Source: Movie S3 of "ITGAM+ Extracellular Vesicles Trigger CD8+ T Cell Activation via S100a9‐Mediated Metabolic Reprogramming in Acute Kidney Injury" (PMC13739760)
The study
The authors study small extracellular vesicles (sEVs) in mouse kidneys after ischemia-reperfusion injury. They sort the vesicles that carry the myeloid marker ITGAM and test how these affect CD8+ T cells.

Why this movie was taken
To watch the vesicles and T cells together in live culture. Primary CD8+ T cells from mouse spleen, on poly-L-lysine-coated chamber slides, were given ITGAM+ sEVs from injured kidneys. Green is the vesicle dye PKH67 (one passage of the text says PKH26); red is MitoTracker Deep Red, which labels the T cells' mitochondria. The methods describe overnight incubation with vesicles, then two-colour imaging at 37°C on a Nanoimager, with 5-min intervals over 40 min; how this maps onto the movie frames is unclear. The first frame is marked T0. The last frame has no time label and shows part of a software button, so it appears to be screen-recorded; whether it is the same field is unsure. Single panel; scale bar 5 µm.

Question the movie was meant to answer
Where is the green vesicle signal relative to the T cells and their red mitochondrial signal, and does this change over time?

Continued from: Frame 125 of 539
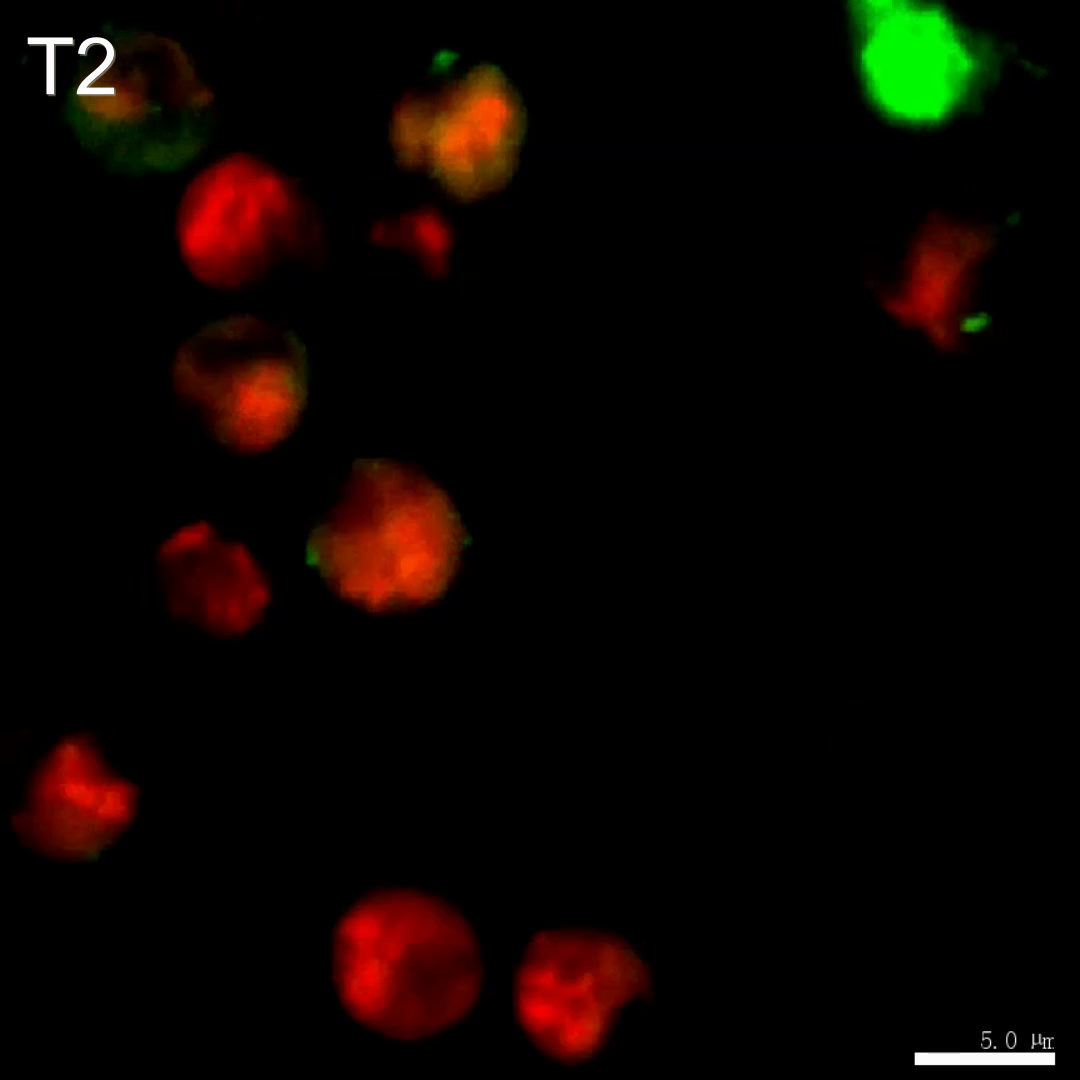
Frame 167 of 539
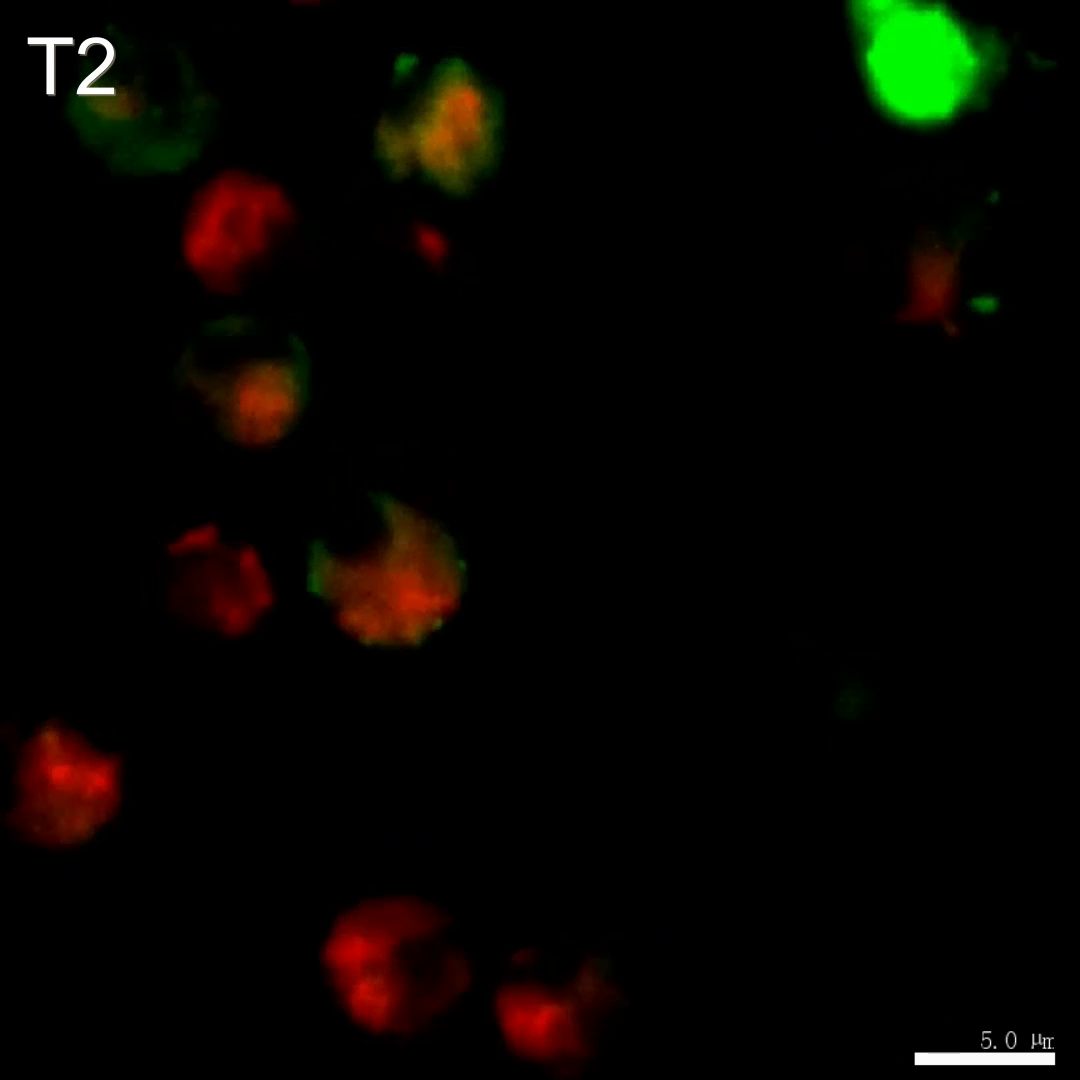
The T cells keep their vesicles attached as they move and turn. On the cell with the elongated PKH67 spot, that spot and its partner swing about 15° back the other way while staying roughly 4 µm apart, as two anchors on one rocking cell would. The elongated spot itself repeatedly changes orientation without leaving its place, so it may be a vesicle cluster or aggregate held flexibly at one point rather than lying flat in the membrane. The uppermost mixed-signal cell turns by about 15°, its mitochondrial lobe and the punctum just outside it rotating together, so that punctum is probably tethered too. The notched cell shifts about 1 µm and rocks one way and then back, its rim puncta broadly following.

MitoTracker fades gradually, first in weak areas, so that notch deepens into a probable nuclear space flanked by PKH67. A neighbouring cell and the one beside the T2 label now show diffuse PKH67 around similar dark spaces, favouring dye in membrane or peripheral cytoplasm over mitochondria. Cells with almost no PKH67 also fade, so no link to vesicles is needed. No vesicle visibly enters the mitochondria.

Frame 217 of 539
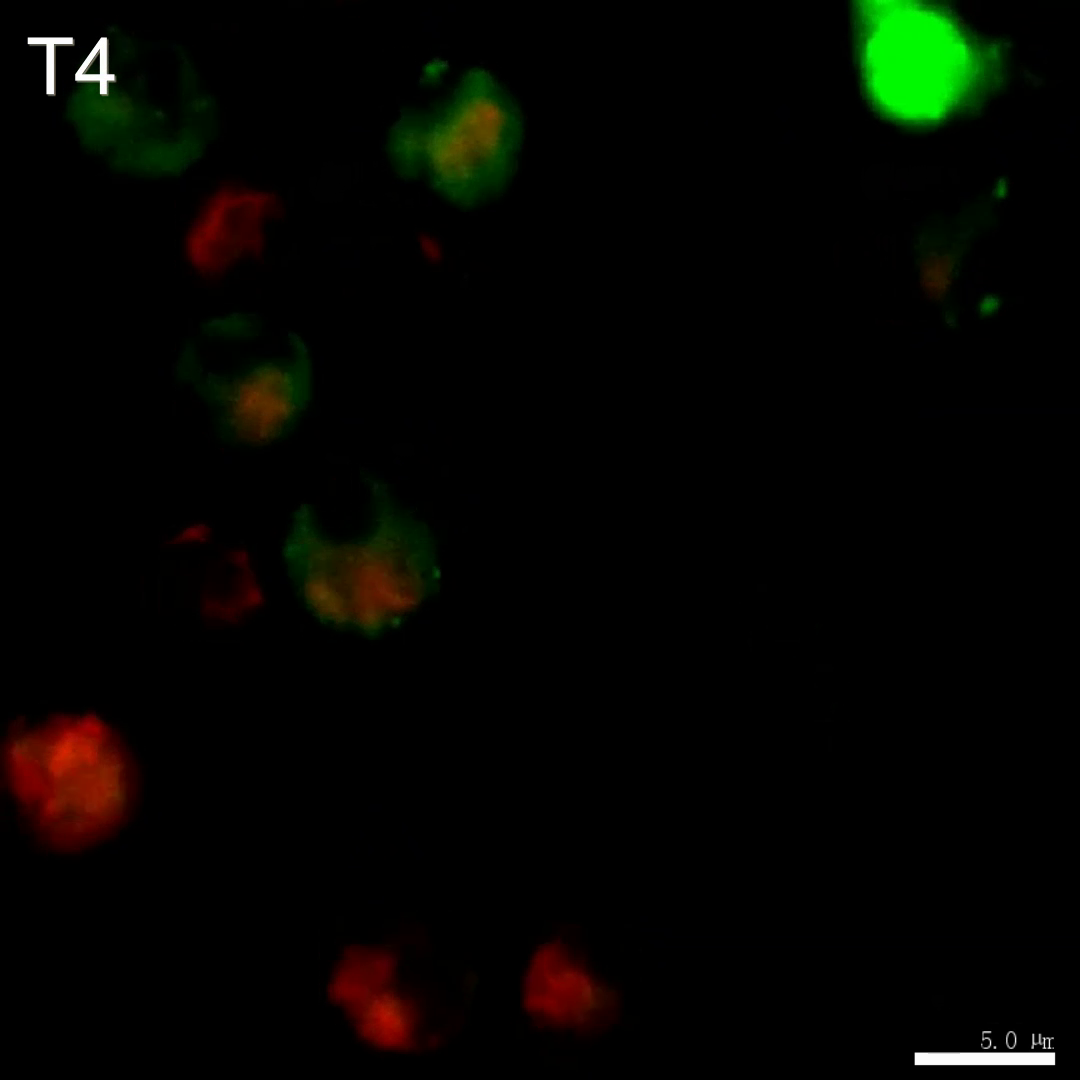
The T cells still hold vesicle dye at their surface and in outer cytoplasm as they move. The notched cell travels about 1 µm, and its notch and rim puncta turn together by roughly 15°. The uppermost mixed-signal cell takes its outlying punctum along over a similar distance. By contrast, the blurred PKH67 spot far from any cell briefly reappears and vanishes, as a free vesicle cluster moving through focus would.

MitoTracker fades again in most cells, leaving small cores within broader diffuse PKH67; the cell beside the T-label loses nearly all of it. The exception is the cell at the field's edge, whose MitoTracker spreads and stays bright. Bleaching alone does not explain that, so it is probably rolling or settling to bring less-bleached mitochondria into the illuminated plane, although a genuine rise in potential is possible. It shows little PKH67, but other PKH67-poor cells fade, so no link to vesicle load follows. No punctum is seen entering the mitochondria.

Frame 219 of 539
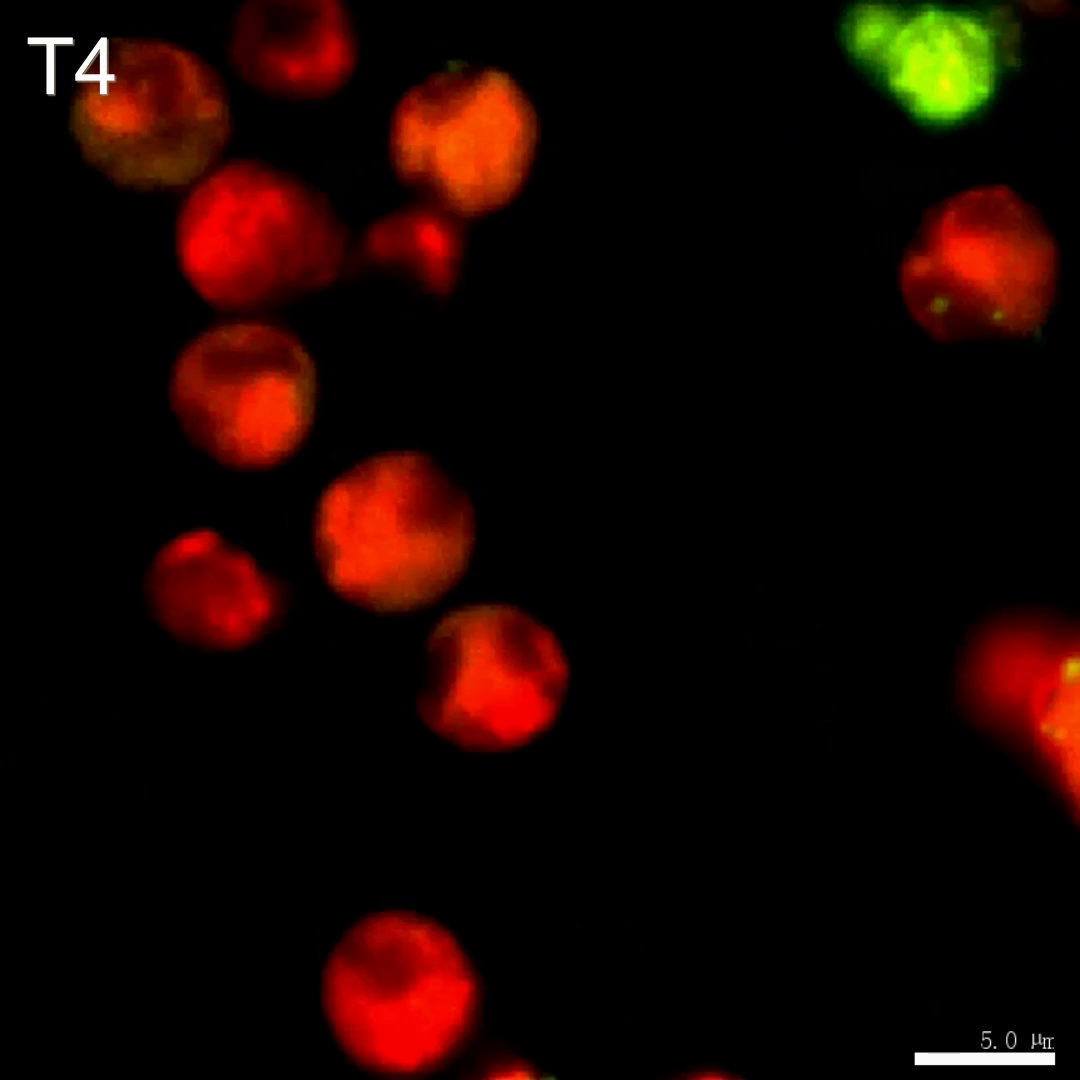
The T cells have not suddenly repolarised: MitoTracker returns across the field within one frame step, marking another cut. Several cells match by position and by PKH67 content, including the uppermost mixed-signal cell and the PKH67-rich cell beside the T-label. That cell had lost almost all MitoTracker and now shows a clear mitochondrial patch, so the fading must again be largely reversible, through dye recovery during a pause or changed illumination, focus or contrast. Some loosely held cells do change: one partner of the former pair and the cell at the field's edge are gone, and another now sits beside the notched cell.

The dying-looking body also gains red-channel signal, and more than the T cells do: its core was almost red-free when the previous clips opened and now reaches over half the level of bright T cells. A failing cell may be binding MitoTracker non-specifically or becoming autofluorescent; display alone explains this less well.

The notched cell probably recurs about 1.5 µm away, its notch turned, but its rim puncta are no longer distinct. On the cell below the lobed body, two PKH67 spots lie within the now-visible outline, over a MitoTracker-poor region. They could be inside the cell or on its surface. PKH67 looks more mixed with MitoTracker elsewhere because red has returned, which does not show vesicles moving into mitochondria.

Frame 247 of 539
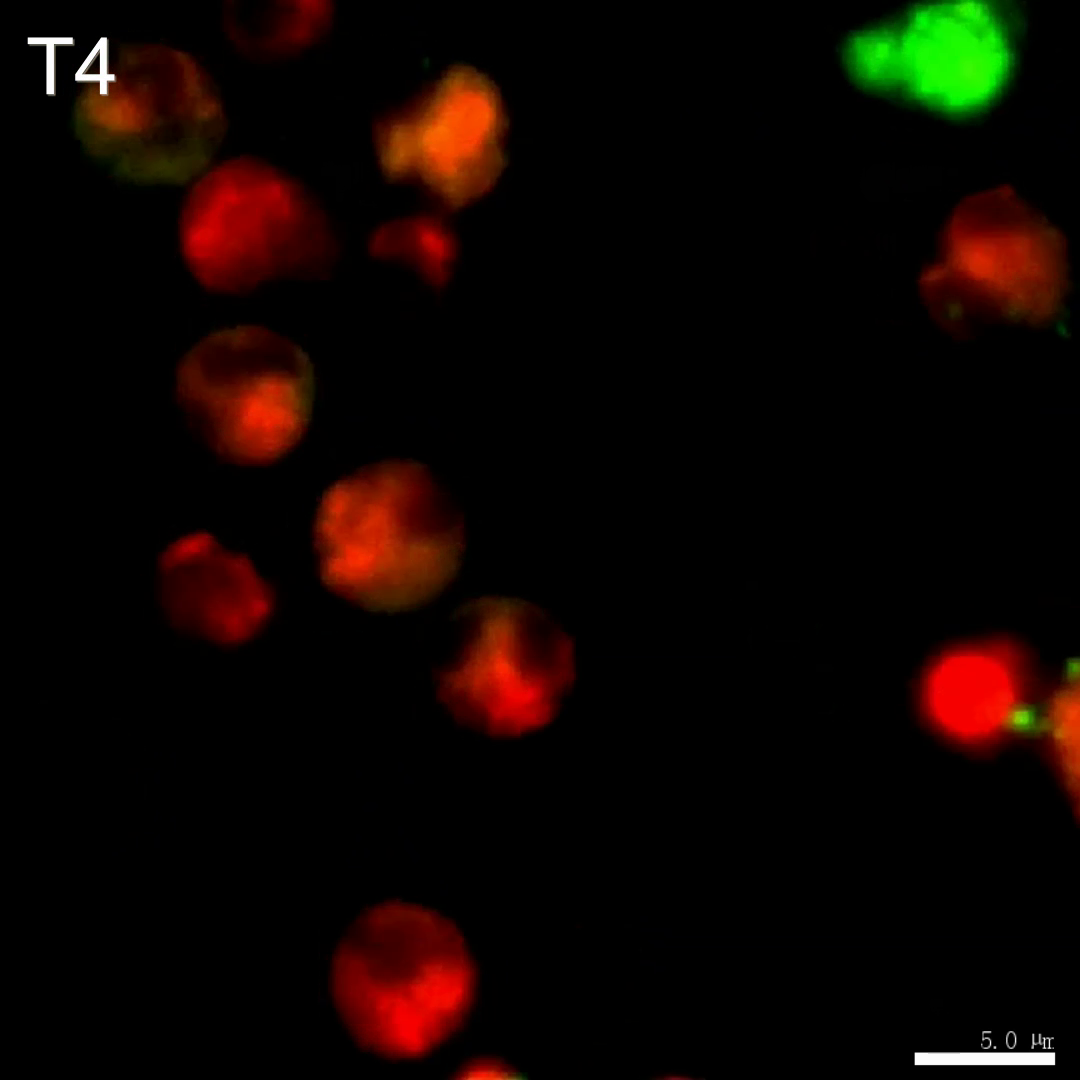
A compact, MitoTracker-rich body beside the edge cell is suddenly in focus. The opening image is held until just before this frame, then in one step its broad haze is replaced by a smooth disc about 3.5 µm wide. It is probably a small cell or fragment that settled to the focal plane during skipped time. The brightening need not be a rise in membrane potential, and saturation hides any internal structure. A bright PKH67 punctum now lies where this body faces the edge cell. It may have been pulled outward from the edge cell's margin, but a different vesicle cluster coming into focus would look the same, so transfer between cells is not shown.

The T cell below the lobed body has shifted under 1 µm with its PKH67 spots following, consistent with attachment or uptake, although two spots dim. The uppermost mixed-signal cell has turned about 15° and likewise carries its faint outer punctum along.

MitoTracker drops by nearly 40% across the field in the same step. A PKH67-poor cell loses at least as much as PKH67-rich ones, which speaks against vesicle-driven depolarisation. The lobed body loses most of its red at once, so that signal is less stable than the T cells' mitochondrial label. No punctum visibly enters mitochondria.

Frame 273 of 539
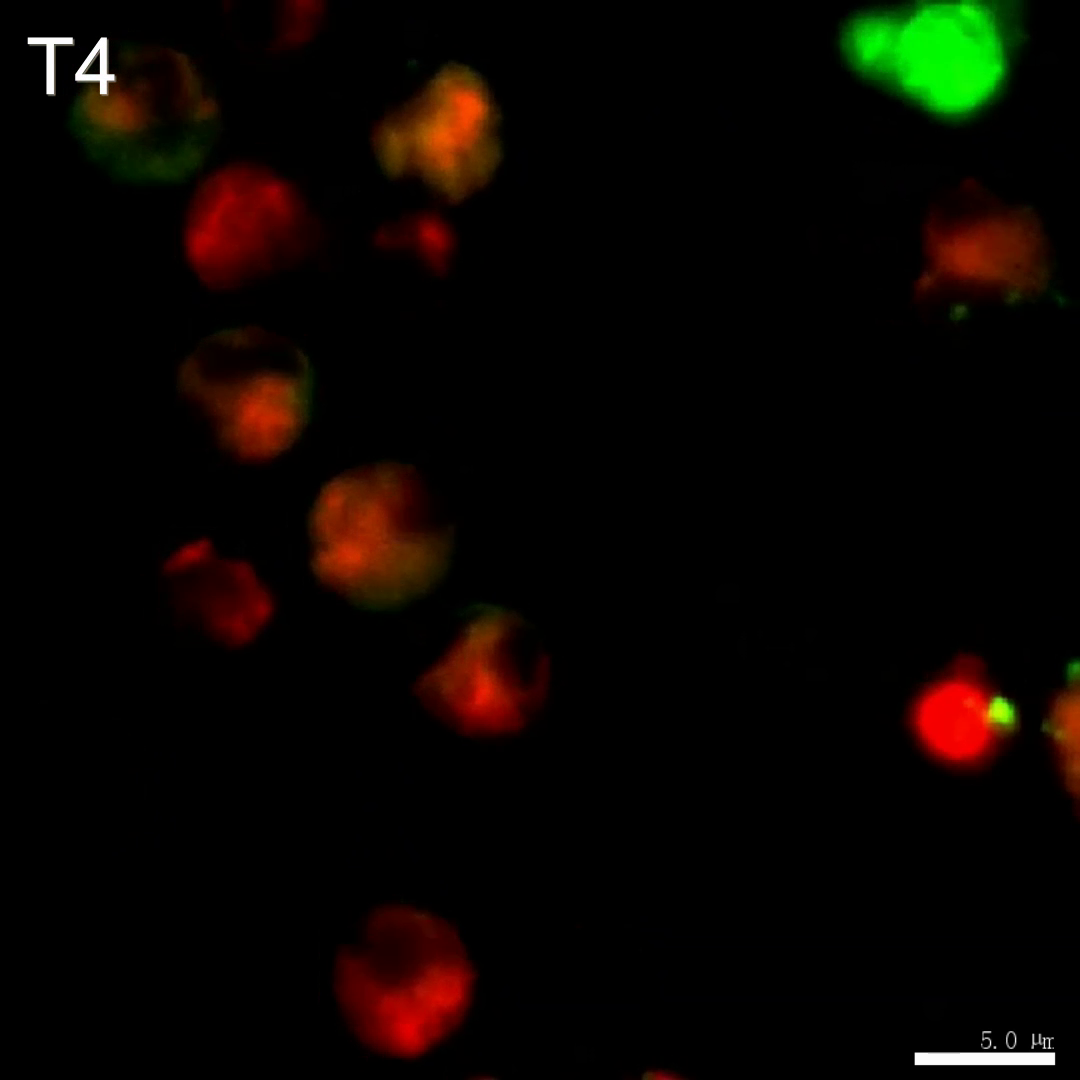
The PKH67 punctum now behaves as if attached to the MitoTracker-rich body rather than to the edge cell. As the body moves about 1 µm, the punctum swings some 30° around it and a faint MitoTracker lobe turns the same way, as expected if the body rolls with the vesicle cluster on its surface. The edge cell's other puncta stay at its margin while the gap to this one widens. That favours adhesion to the body, though the cluster's origin is still unknown. The punctum ends partly overlapping the body's bright rim, which could be surface overlap and does not show uptake into mitochondria.

The T cell below the lobed body now has a PKH67 spot just beyond its receding MitoTracker margin. The spot hardly moves while the cell shifts, weakening my earlier claim that it follows the cell. Elsewhere, fading MitoTracker exposes PKH67 around the outer cytoplasm or membrane, notably in the cell beside the T-label, so falling overlap again does not mean vesicle export.

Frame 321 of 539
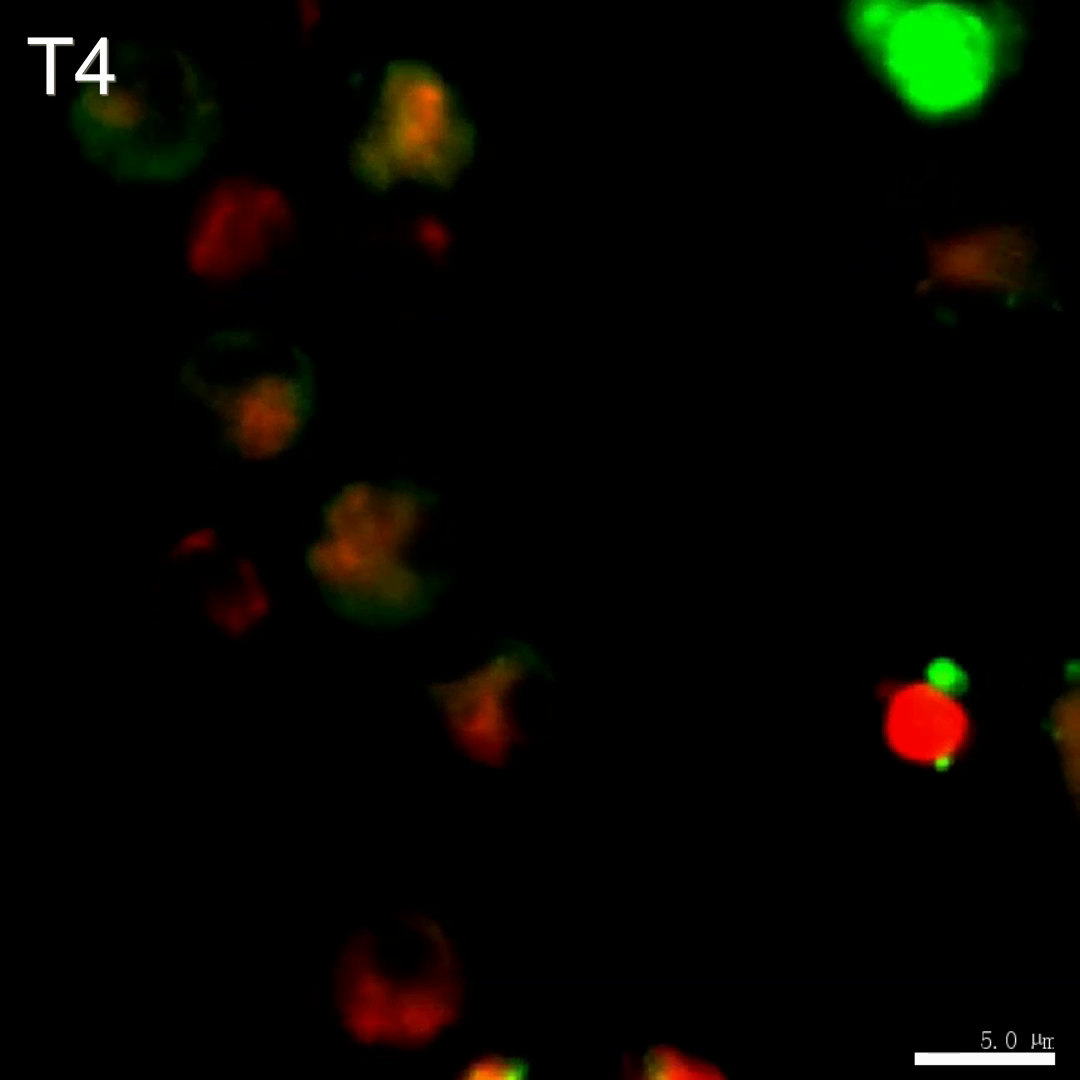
The MitoTracker-rich body rolls with its vesicles attached. Its large PKH67 cluster swings another 60° or so around it, quickly at first, while the faint MitoTracker lobe turns about as far the same way. The cluster now lies just outside the rim it had overlapped, so that overlap was at least partly projection, not vesicle dye inside mitochondria. A second PKH67 spot emerges on the opposite side and turns in step with the first, probably another attached cluster rotating into view. The body moves about 1 µm farther from the edge cell, whose own puncta stay put, so no vesicle passes between them here.

The uppermost mixed-signal cell shifts by about 1 µm, turning with its faint outer punctum, again as if tethered. MitoTracker fades in most other T cells, including PKH67-poor ones, leaving thin PKH67 outlines around probable nuclei. This suggests dye in membrane or peripheral cytoplasm, and the falling overlap again reflects loss of red signal.

